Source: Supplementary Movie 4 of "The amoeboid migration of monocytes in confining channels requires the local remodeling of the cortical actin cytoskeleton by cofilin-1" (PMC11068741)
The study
The authors place THP-1 cells, a human acute monocytic leukaemia line used as a model for monocytes, in narrow PDMS microchannels that mimic the confinement of small blood vessels. They film the cells live and use siRNA to test what regulators of actin and myosin do in cell shape and movement.

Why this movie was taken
It is part of the test of cofilin-1, an actin-severing protein. One THP-1 cell treated with cofilin-1 siRNA is filmed in a channel coated with VCAM-1 (1 µg/mL). The cell expresses LifeAct-EGFP, which labels filamentous actin (shown in greyscale, brighter means more signal). Single panel, central focal plane of the cell; a companion movie shows a ventral plane. The channel is 3 µm high, 8 µm wide and 100 µm long, and appears to run vertically in the frame; its walls are not labelled. The printed clock runs from 0 to 260 min over 53 frames, so about 5 min per frame. No scale bar is visible.

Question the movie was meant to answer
When cofilin-1 is depleted, how do the cell's two ends, its surface and its F-actin behave over time, and does the cell change position in the channel?

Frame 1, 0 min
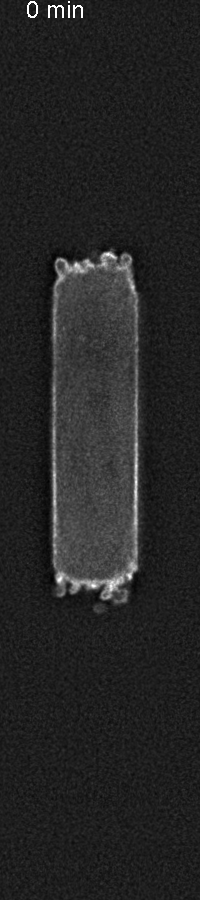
This THP-1 monocyte is squeezed into a channel about as wide as a small capillary, and it fills the channel from wall to wall as a plug roughly four times longer than wide, or about 30 µm if it spans the full 8 µm. The VCAM-1 coating offers a ligand for its α4β1 integrin. To migrate, such a cell normally becomes polarised: actin assembles at one end, while myosin II contracts the cortex and helps retract the other. Cofilin-1 severs old filaments, which recycles actin monomers and keeps the cortex thin and remodelable. Depleting it tests whether the cell can still break symmetry and move when turnover is impaired.

At the start the cell shows no clear front or rear. LifeAct marks a thin, continuous cortex along both side walls, and brighter, patchy F-actin at both ends, where clusters of small rounded protrusions emerge. These are probably blebs, pushed out by internal pressure where the membrane is free of the wall; several have F-actin rims, suggesting that a cortex has already re-formed beneath their membrane. The even interior signal is probably mostly unbound or monomer-bound reporter. A single frame cannot show whether these blebs are cycling or stalled, or whether the cell is moving.

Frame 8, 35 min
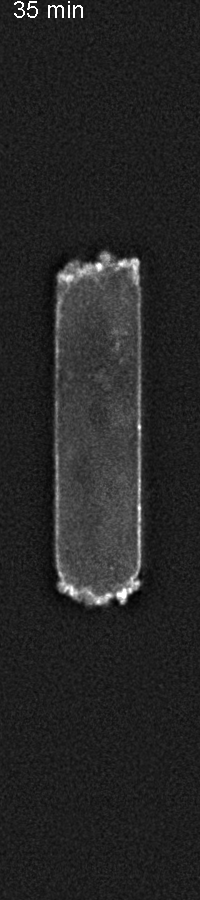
The cell keeps blebbing at both ends without choosing a front. This settles one open point: the blebs are cycling. The rimmed blebs at the lower end are gone or replaced within 5 to 10 min, a broad faint bleb 2 to 3 µm wide stands there only at 15 min, and new large ones rise at the upper end at 25 and 30 min, then are no longer distinct by 35 min. In other cells a bleb can swell in tens of seconds and retract within a few minutes, once cortex re-forms beneath it (PMC5709380), so sampling every 5 min probably misses whole cycles.

Actin assembly, and probably contraction, therefore still work with cofilin-1 reduced. The lower end now carries mostly compact, bright F-actin clumps on a rounded cap; these may be collapsed blebs whose filaments are slow to disassemble, though without a control cell that is a guess. The side cortex stays thin. Both ends drop together by about 1 to 1.5 µm between 10 and 15 min and are back by 25 min, with length nearly unchanged, so the whole cell slides, or the stage moves, to and fro. The opposing protrusions produce no net migration.

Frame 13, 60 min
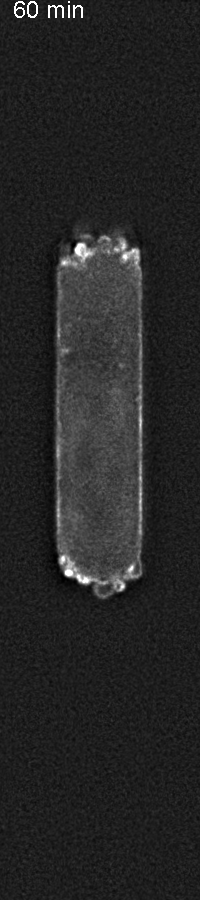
The cell still blebs at both ends, but its whole body has now shifted slightly toward the upper end. Both ends move the same way by about 1.5 to 2 µm in 25 min with length nearly unchanged, so this is displacement rather than stretching. It is very slow, and because the walls are unlabelled, stage drift remains possible.

The upper end blebs more vigorously: several F-actin-rimmed blebs stand along it at 50 min, and a dense actin cap fills one corner at 55 min. That cap is gone by 60 min, when a bright bleb sits near the opposite corner, so protrusion is not held at one site. Rimmed blebs also keep forming at the lower end, at 50 and 60 min, so it has not become a quiet, retracting rear.

The cap's loss within 5 min weakens my guess that F-actin clumps disassemble slowly. Residual cofilin-1, or its relative ADF, may sustain turnover, though the cap could also have left the focal plane.

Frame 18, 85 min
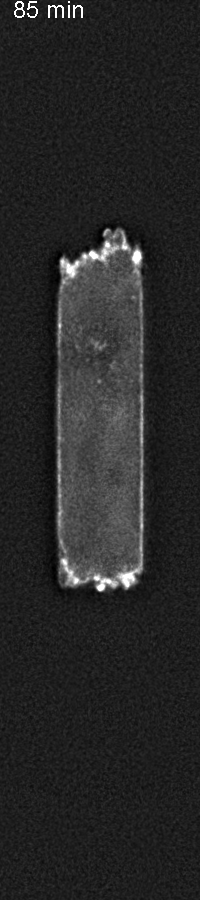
The cell keeps blebbing at both ends, but its upper end now favours one side. From 70 min that end slants, with the half near one wall ahead by 1 to 2 µm; large blebs rise there at 70 min, and a paired, F-actin-rimmed bleb stands in the same half at 85 min. The cortex there is probably weaker or less firmly attached to the membrane, so pressure keeps breaking through. My 60 min remark that protrusion is not held at one site holds less well here.

The faintly rimmed bleb at 70 min, bright-rimmed blebs at 75 min and dense F-actin band at 80 min fit expansion, cortex rebuilding and collapse, though 5 min sampling cannot follow a single bleb.

The lower end changes from a rounded cap to a blunt edge by 75 min, still lined with F-actin clumps. It rises by about 1.5 µm between 65 and 75 min, but this is not a retraction of that end alone: the upper end rises nearly 2 µm over the same time with cell length almost constant, and both fall back by about 1 to 1.5 µm by 85 min. The whole cell, or the stage, has moved up and back. The earlier upward shift has therefore not become sustained migration: local asymmetry has not polarised the whole cell.

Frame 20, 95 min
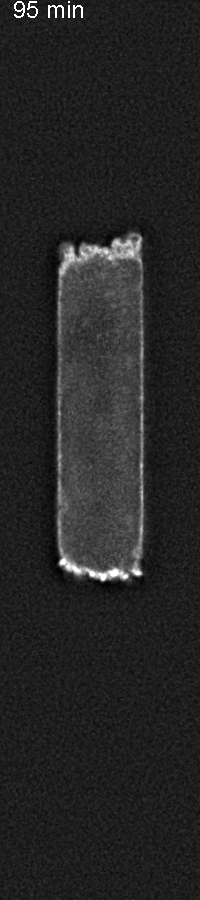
The cell now behaves differently at its two ends for the first time, although only the last frame shows it clearly. At the upper end, the paired bleb of 85 min is gone by 90 min, leaving a dome capped with dense F-actin. By 95 min, groups of F-actin-rimmed blebs span nearly the whole width, tallest in the half favoured earlier. The weak region is therefore probably not confined to one side. The packed rims form a mesh, suggesting that new blebs rise beside or from older ones before their cortex is dismantled; impaired turnover could favour this, but overlapping blebs would look similar.

The lower end instead loses its loose clumps and corner bleb between 90 and 95 min, becoming a compact, bright F-actin band that draws in by about 0.7 µm. Actomyosin contraction probably pulls it smooth, as in a retracting rear. The upper outline rises by about 0.4 µm over the same 5 min, carried by its new layer of blebs, so the cell shortens by only about 0.4 µm. These steps are smaller than the common shifts both ends have already made, so they are not yet migration. Whether this asymmetry lasts remains open.

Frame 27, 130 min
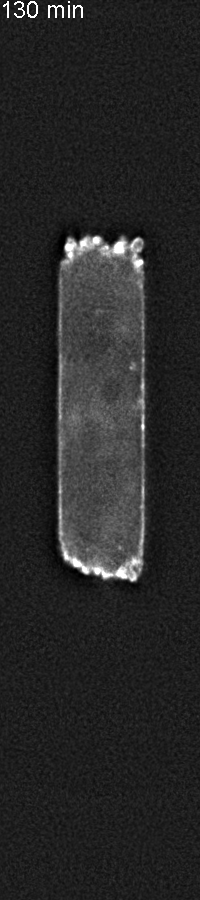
The cell does not keep the front-rear difference seen at 95 min. By 105 min its lower end puts out F-actin-rimmed blebs again, which contract into a smooth band by 125 min, and another rises at one corner at 130 min. That end had therefore not become a stable rear, as I suggested.

The upper end carries mainly dense F-actin clumps from 100 to 120 min, then two large rimmed blebs at 125 min, when the lower end is smooth. Contraction at one end may drive pressure toward the other, but both bleb at 130 min, so any alternation is loose. Bright F-actin persists on one upper shoulder from 100 to 110 min, which could reflect slow disassembly or repeated bleb collapse.

Both ends shift downward by about 1 to 1.5 µm by 110 min and return by 125 min, with length nearly unchanged. Whether a weak tug-of-war or stage drift, this gives no net migration, and makes the shift at 60 min look less like directed movement.

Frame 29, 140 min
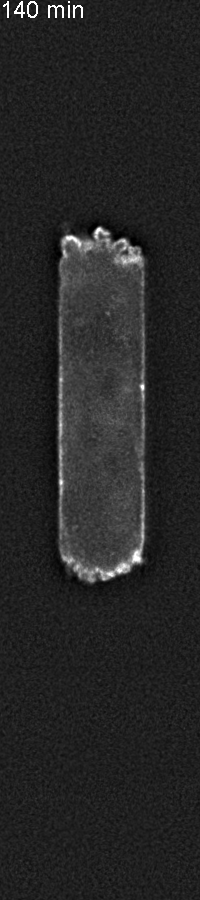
The cell keeps blebbing at both ends, and its upper end goes from compacted F-actin to open blebs within 5 min. At 135 min that end slants, with dense F-actin clumps massed on the leading half. By 140 min most clumps have given way to hollow, F-actin-rimmed blebs. Relative to the cytoplasm, the F-actin at this end stays about the same in total, so filaments seem to be redistributed from clumps into rims, or replaced as fast as they are lost, rather than simply dismantled. Contraction probably raises pressure until membrane breaks free again, and a cortex then assembles beneath it.

The broad bleb at one shoulder, nearly 2 µm wide, opens straight into the cytoplasm, so the old cortex at its base has been torn or dismantled. At the opposite shoulder, an F-actin band remains where clumps sat at 135 min, with new blebs beyond it. This supports blebs rising outside older cortex, and suggests that clearance of old cortex is locally uneven rather than blocked, though shifts in focus could contribute.

The lower end becomes a rounded cap with small blebs. Apart from the blebs themselves, neither end moves appreciably, so this activity still produces no migration.

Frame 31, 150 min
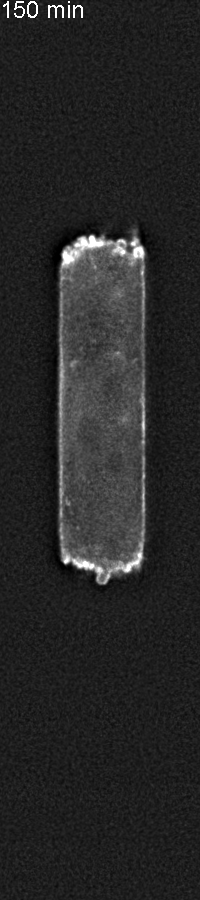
Both ends of the cell now compact together, as the open blebs at the upper end collapse into dense F-actin. The broad shoulder bleb of 140 min has given way to clumps by 145 min, while a rimmed dome bulges from the middle of that end. By 150 min the dome has flattened, and the brightest F-actin lies along one half and its shoulder; small rimmed blebs remain toward the other wall. Clumps appearing where a bleb stood fit actomyosin pulling the rebuilt cortex inward and crowding its filaments, though overlapping small blebs could look similar. Crowding fits better than new assembly, because the F-actin at this end, measured against the cytoplasm, changes by only about 5 to 10% in total while its densest area grows between 145 and 150 min; part of the brightening since 140 min is display scaling.

The lower end flattens from a rounded cap into a compact band, drawing its middle in by about 1 µm. At 150 min one narrow, F-actin-rimmed bleb protrudes there, probably where pressure breached a weak spot. Simultaneous compaction weakens my idea that contraction at one end drives blebbing at the other. The corners barely move, so the cell still has no front and does not migrate.

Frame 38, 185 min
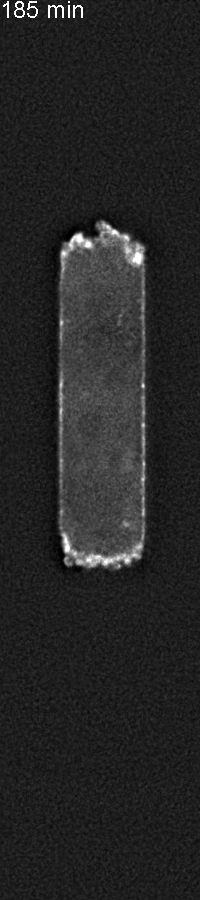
The cell keeps blebbing at both ends, but now mostly through small blebs, and the site of protrusion wanders. At the upper end, an F-actin-rimmed bleb about 1.3 µm wide stands at one corner at 170 min. The opposite half leads at 175 min, and the middle bulges at 180 and 185 min under a chain of small blebs. This weakens my 85 min idea of a lasting weak region on one side: weak spots probably form and heal across the whole end. None of these blebs is as broad as the one at 140 min, perhaps because dense cortical F-actin lets membrane escape only through small gaps.

At the lower end, an F-actin strand lies inside one corner at 155 and 160 min, is reduced to a short remnant at 165 min and is no longer distinct by 170 min. It may be old cortex left behind as membrane detached, later dismantled, or a fold crossing the focal plane. That end tapers around a single bleb at 160 min, then compacts again. Cell length is unchanged, and both ends sit only about 0.5 µm further up than at 150 min, so any net movement is very slow creep.

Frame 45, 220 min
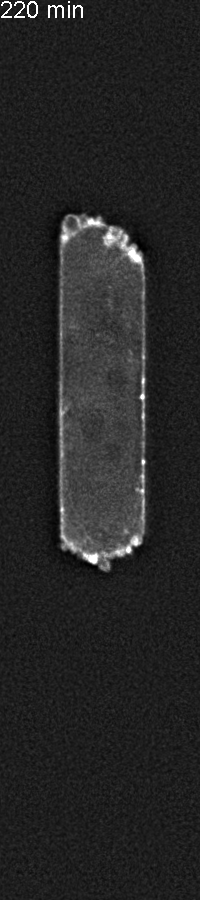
The cell again becomes lopsided at its upper end while its body stays put. That end levels off under dense F-actin by 195 to 200 min. From 205 min the half along one wall leads, and by 210 min the end is split into two lobes. By 215 min the other half has drawn back by up to about 1 µm beneath a thick F-actin band. Actomyosin probably contracts the dense half while pressure pushes out the less reinforced one. The leading half gains about 2 µm over the interval while the other half gains nothing, so this is a division within one end, not a front and rear.

At 220 min a hollow, F-actin-rimmed bleb stands at the leading corner, outside a continuous F-actin arc. Unlike the broad bleb of 140 min, it seems to have risen over intact older cortex, although its neck could lie out of focus.

The lower end tapers at 205 min as one corner draws in, then rounds up with both corners about 1 µm further in, and puts out a narrow bleb at its tip by 220 min. A faint dark spot inside, probably an organelle excluding the reporter, is at nearly the same place at 195 min and from 210 to 220 min, so the interior does not follow the leading half forward.

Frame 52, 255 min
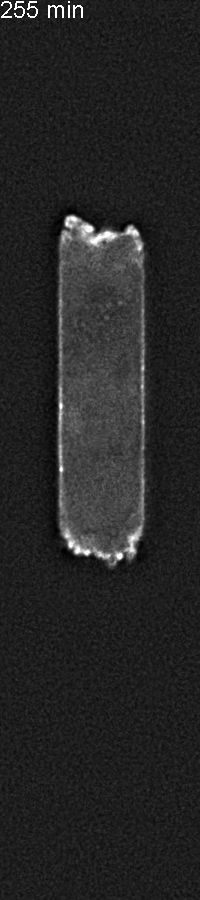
The cell still swings between blebbing and contraction at its upper end, and by 255 min contraction has drawn the middle of that end inward. At 225 min the 220 min corner bleb is gone and the end is nearly level. By 230 min a new bleb about 2 µm wide bulges at the same corner, with a thin F-actin rim and a neck open to the cytoplasm, so the cortex beneath it has been torn or dismantled. My 185 min suggestion that dense F-actin permits only narrow blebs therefore does not hold generally.

By 240 min small rimmed blebs cover a tilted dome. The end is then stepped, until a dense F-actin band spans a concave middle 1 to 2 µm deep at 255 min. Actomyosin probably pulls this band inward while the corners stay forward, perhaps held by wall adhesion. Through all of this the half that has led since 205 min stays ahead, usually by 1 to 1.5 µm and by about 3 µm at 230 min, with only the pause at 225 min. This is the longest-held asymmetry so far, and suggests a side that is lastingly easier to push out.

The lower end alternates between tapered, flat and rounded, with small blebs at 255 min, and shows no matching rear. Cell position hardly changes, so the lopsided upper end still does not carry the cell forward.

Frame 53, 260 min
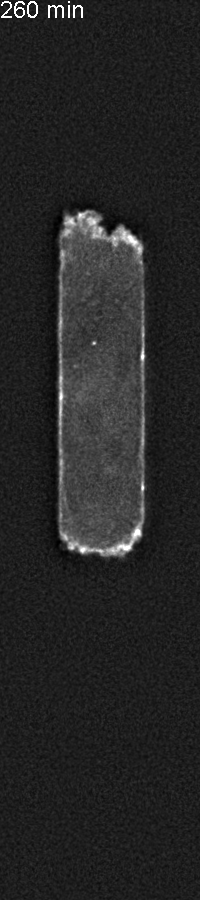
By the last frame, the cell has undone the contraction seen at its upper end five minutes earlier. The dense F-actin band across the concave middle is gone, and two clusters of dimmer, F-actin-rimmed blebs have filled in from either side, leaving a narrow cleft between them. The cortex there probably relaxed or broke, letting pressure push membrane out again. The band's loss shows that F-actin can still be reorganised within 5 min, although the crowded rims could still reflect slowed turnover. The highest points now sit inward from the corners, which weakens my guess that wall adhesion held them forward.

The lower end does the reverse: its small blebs collapse into a smooth band, drawing the tip in by about 1 µm. A single bright punctum inside the cell may be a small actin aggregate, but one frame cannot say.

Over 260 min this cell keeps remodelling both ends without building a front and a rear, even though one half of the upper end has stayed ahead since 205 min. Both ends finish about 3.6 µm above their starting place with length still about 30 µm. That averages under 1 µm per hour, with repeated shifts of 1 to 1.5 µm in both directions in the first two hours, so the cell creeps at most. Without a control cell here, the movie alone cannot attribute that to cofilin-1 loss.

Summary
This confined THP-1 cell works as a pressurised plug: actomyosin probably contracts its cortex, membrane blebs where the cortex gives way at the free ends, and new F-actin forms beneath it. Both ends carry blebs or F-actin clumps from 0 min, while the side cortex stays thin. The bright F-actin at each end is rearranged so fast that its pattern at one frame hardly predicts the next, 5 min later. End-to-end asymmetries do not last: the lower end smooths at 95 min and blebs again by 105 min. The upper end opens broad blebs at 140 min, compacts by 150 min, carries smaller blebs by 185 min, then contracts into a concave band at 255 min and refills with blebs by 260 min. Within that end, however, one half stays ahead from 205 min to the close, almost without a break.

My repeated "no migration" needs qualifying. Until about 125 min both ends slide up and down together, often by 1 to 1.5 µm, and after that they climb more steadily. Between 0 and 260 min both rise by about 3.6 µm, with length unchanged at about 30 µm, which is under 1 µm per hour.

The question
The movie answers partly. It clearly shows two active ends, bleb-covered and rich in F-actin, with no lasting front and rear. F-actin clumps, rims and bands keep forming and disappearing there, so remodelling continues.

The cell ends only about a tenth of its length from where it began. The sideways shift, about 0.4 µm by 85 min and 0.6 µm by 135 min, suggests some stage drift early on. Later the sideways position is constant, and the broad brightness pattern of the side cortex stays in place while the ends and the cell interior rise by roughly 1.5 to 2 µm. This favours slow creep past a stationary side cortex, but only moderately, because a fixed unevenness of channel or illumination could give such a pattern.

The paper's other movies set the scale. A motile cell travels about 15 µm per hour, with a ragged, F-actin-rich front and a smooth rear cap. A non-motile cell without the siRNA also blebs at both ends, and itself shifts by 8 to 10 µm in 240 min, so two blebbing ends are not specific to cofilin-1 loss. What differs is that the depleted cell carries more F-actin at its ends, about twice the bright area at one end and a third more at the other, and smaller, more crowded blebs. That is one cell of each kind, so it is a lead and not a result.

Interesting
First, some blebs seem to rise outside older, intact F-actin (220 min), while others open into the cytoplasm (140, 230 min). Cortex clearance may vary locally. Confidence is moderate to low, because necks may lie out of focus. Fast three-dimensional imaging of membrane and F-actin, with and without cofilin-1 rescue, would test this.

Second, dense F-actin bands can vanish within 5 min (255 to 260 min). The companion ventral plane shows the same change, so a shift of focus is unlikely. In confined melanoma cells, depleting cofilin-1 alone gave smaller blebs and more F-actin but near-normal actin turnover at bleb necks; turnover slowed only when ADF was removed too (PMC8253594). ADF or residual cofilin-1 may likewise sustain turnover here. Photobleaching recovery of fluorescent actin, plus ADF co-depletion, would test it.

Third, the side cortex, fairly even at 0 min, later carries discrete bright foci (90, 140, 235 and 260 min). Most are gone within a frame or two, but one site recurs at the same place from about 150 to 195 min. They could be integrin-linked actin sites gripping the VCAM-1-coated wall, or small cortical folds; the non-motile cell without siRNA has them too. Confidence is low. Imaging α4 integrin or paxillin with wall fiducials, and blocking α4β1, would distinguish these and also separate creep from drift.

